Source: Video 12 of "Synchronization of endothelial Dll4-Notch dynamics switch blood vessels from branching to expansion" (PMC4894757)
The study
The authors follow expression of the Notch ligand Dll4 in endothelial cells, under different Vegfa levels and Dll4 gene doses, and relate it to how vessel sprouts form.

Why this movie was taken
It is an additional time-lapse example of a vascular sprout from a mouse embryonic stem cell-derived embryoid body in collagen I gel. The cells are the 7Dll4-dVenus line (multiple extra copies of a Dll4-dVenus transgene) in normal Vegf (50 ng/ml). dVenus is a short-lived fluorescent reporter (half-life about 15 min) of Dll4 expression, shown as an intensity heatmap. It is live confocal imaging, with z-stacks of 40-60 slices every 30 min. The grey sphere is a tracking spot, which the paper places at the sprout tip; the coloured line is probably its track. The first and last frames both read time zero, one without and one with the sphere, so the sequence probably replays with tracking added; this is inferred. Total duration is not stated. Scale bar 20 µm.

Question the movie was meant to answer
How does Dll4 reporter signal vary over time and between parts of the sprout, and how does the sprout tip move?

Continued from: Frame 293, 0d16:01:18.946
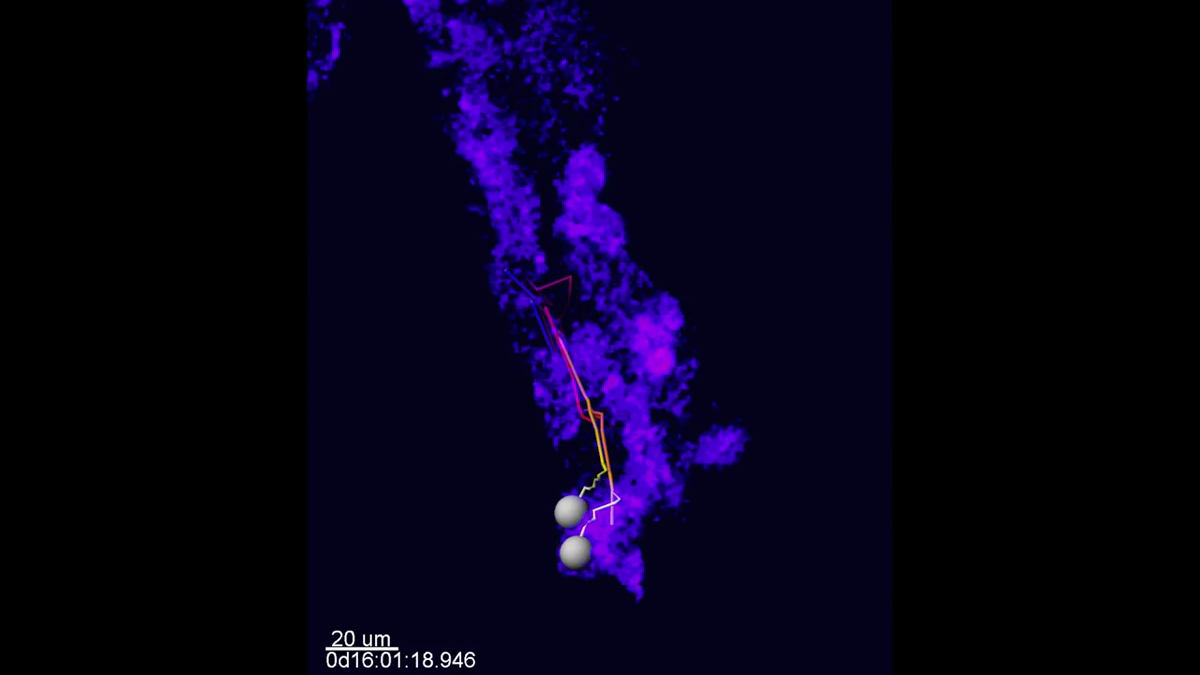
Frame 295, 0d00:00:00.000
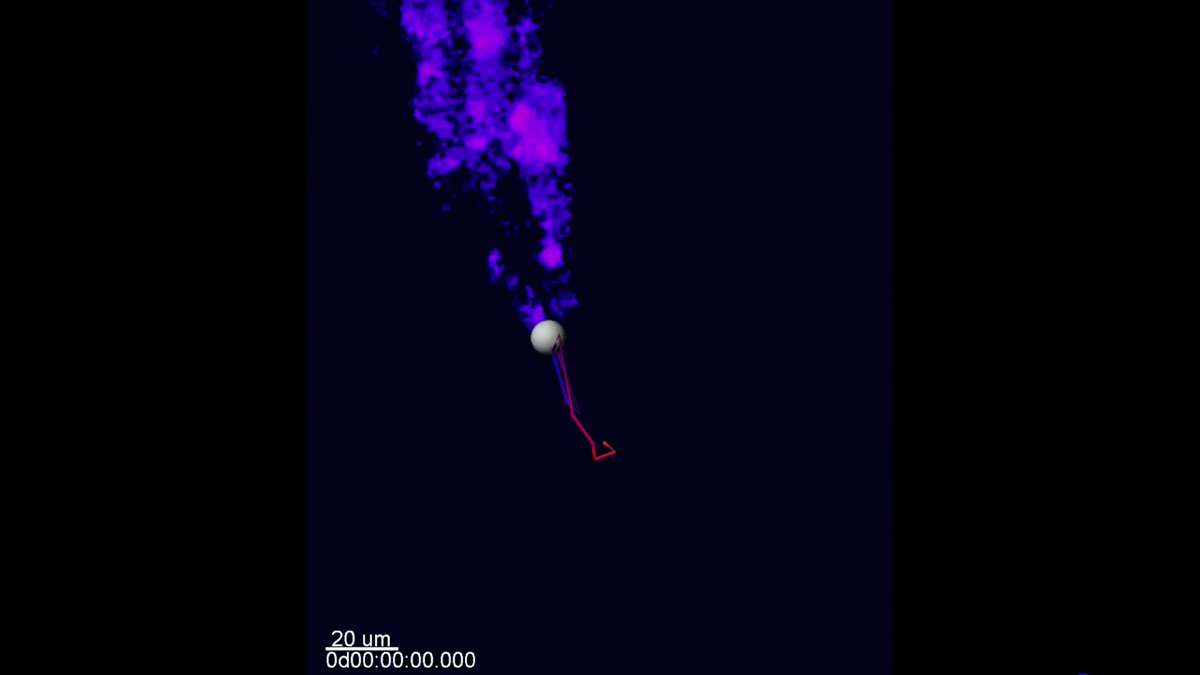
The recording restarts at time zero, so the sprout has not retracted; the opening Dll4 pattern returns, now with one sphere at the leading tip. It sits at the very end of the reporter, about 11–12 µm ahead of the front sphere in the two-sphere pass, so this pass best matches the tip tracking the background describes.

The tip again has little visible Dll4 reporter: only weak patches lie next to the sphere, while the strongest expression is in a cell about 55–60 µm behind. Leading position therefore does not need peak Dll4 at this moment, although the sphere may cover some signal.

The path shows a tip that extends about 20 µm, returns almost to its start, then advances to about 35 µm before turning sideways and slightly back. This fits a process probing the collagen, withdrawing and re-extending, though loss of short-lived dVenus in the process could mimic withdrawal. The path stops at roughly half the reach of the earlier ones, so it probably covers only the early advance and stall. The spots may simply not have been linked beyond that point, so the path's end need not mean that the tip stopped there.

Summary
The sprout is a cord of endothelial cells invading collagen. In other work, Vegfa raises Dll4, which activates Notch in neighbours and restrains their Vegf response [PMC4961802]. Short-lived dVenus reports recent Dll4 expression here, not Notch activity.

At 0 h the strongest reporter lies 55–60 µm behind a weakly expressing tip. The front extends about 22 µm in an hour, falls back almost to its start by 1.5 h, advances until about four, then stalls while a second expressing strand draws level. Meanwhile total reporter falls about 40%, and stalk signal falls by about three quarters. From 7.5 to 10.5 h the front advances again and the leading strand fills with signal. From about 10.5 h stalk signal recovers too, and by 16 h total reporter is roughly three times its 5–8 h level. The leader compacts and re-extends from 10.5 to 13 h, followers close up by 14 h, the front reaches sideways by 15 h, and at 16 h the brightest reporter is in an outer follower. The reporter front gains about 70 µm overall. The later returns to time zero are replays with many spheres, then two, then one.

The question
Reporter signal varies in two ways. Its peak position shifts without a lasting tip maximum. The tip, mid-sprout and stalk also dim and then recover over hours, with the mid-sprout rising from about 8.5 h and the stalk and front after 10 h. A separate group beside the stalk does the opposite for much of the time, brightening by 5 h and fading by 14, which argues against a purely uniform imaging change. The untracked frames at 0, 5 and 15 h show this best. The tip moves in bursts with withdrawal, stalls and sideways steps. The single sphere follows it to 16 h, although its drawn path covers only the early part: net advance is about 60 µm, nearly all by 10.5 h. Without cell outlines, a Notch readout or finer sampling, expression in individual cells, true oscillation and tip-cell exchange remain unresolved. One dip and recovery does not make a rhythm.

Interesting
1. Advance may precede Dll4 recovery. The tracked spots gain 16–17 µm between 7.5 and 8.5 h, while the leading strand fills mainly from 9 h. New contacts or Vegf exposure could raise Dll4 after movement starts. Confidence is low to moderate, because the reporter edge moved only about 10 µm. A membrane marker and 5–10 min imaging would test the order.

2. Dll4 recovers across much of the sprout as the front stalls and widens after 10.5 h, leaving leader and followers at similar levels around 14–15 h. High Vegf is reported to synchronise Dll4 across cells and favour vessel expansion over branching [PMC4894754]; extra Dll4 copies could act similarly. The broad rise is fairly clear, its cause uncertain. A second 7-copy sprout and a 3-copy sprout from the study also dip by roughly 25–30% around 5–6 h and recover, so shared culture or imaging effects and cells entering view may contribute. Compare many normal-copy sprouts using a nuclear marker and a Notch reporter.

3. The front switches between extending before its rear follows (0–6.5 h) and moving as a unit (7.5–10.5 h). This could reflect changing matrix grip or follower pushing. Confidence is moderate for the motion, low for the mechanism. Mosaic membrane labelling, matrix-displacement imaging and follower ablation would separate these.

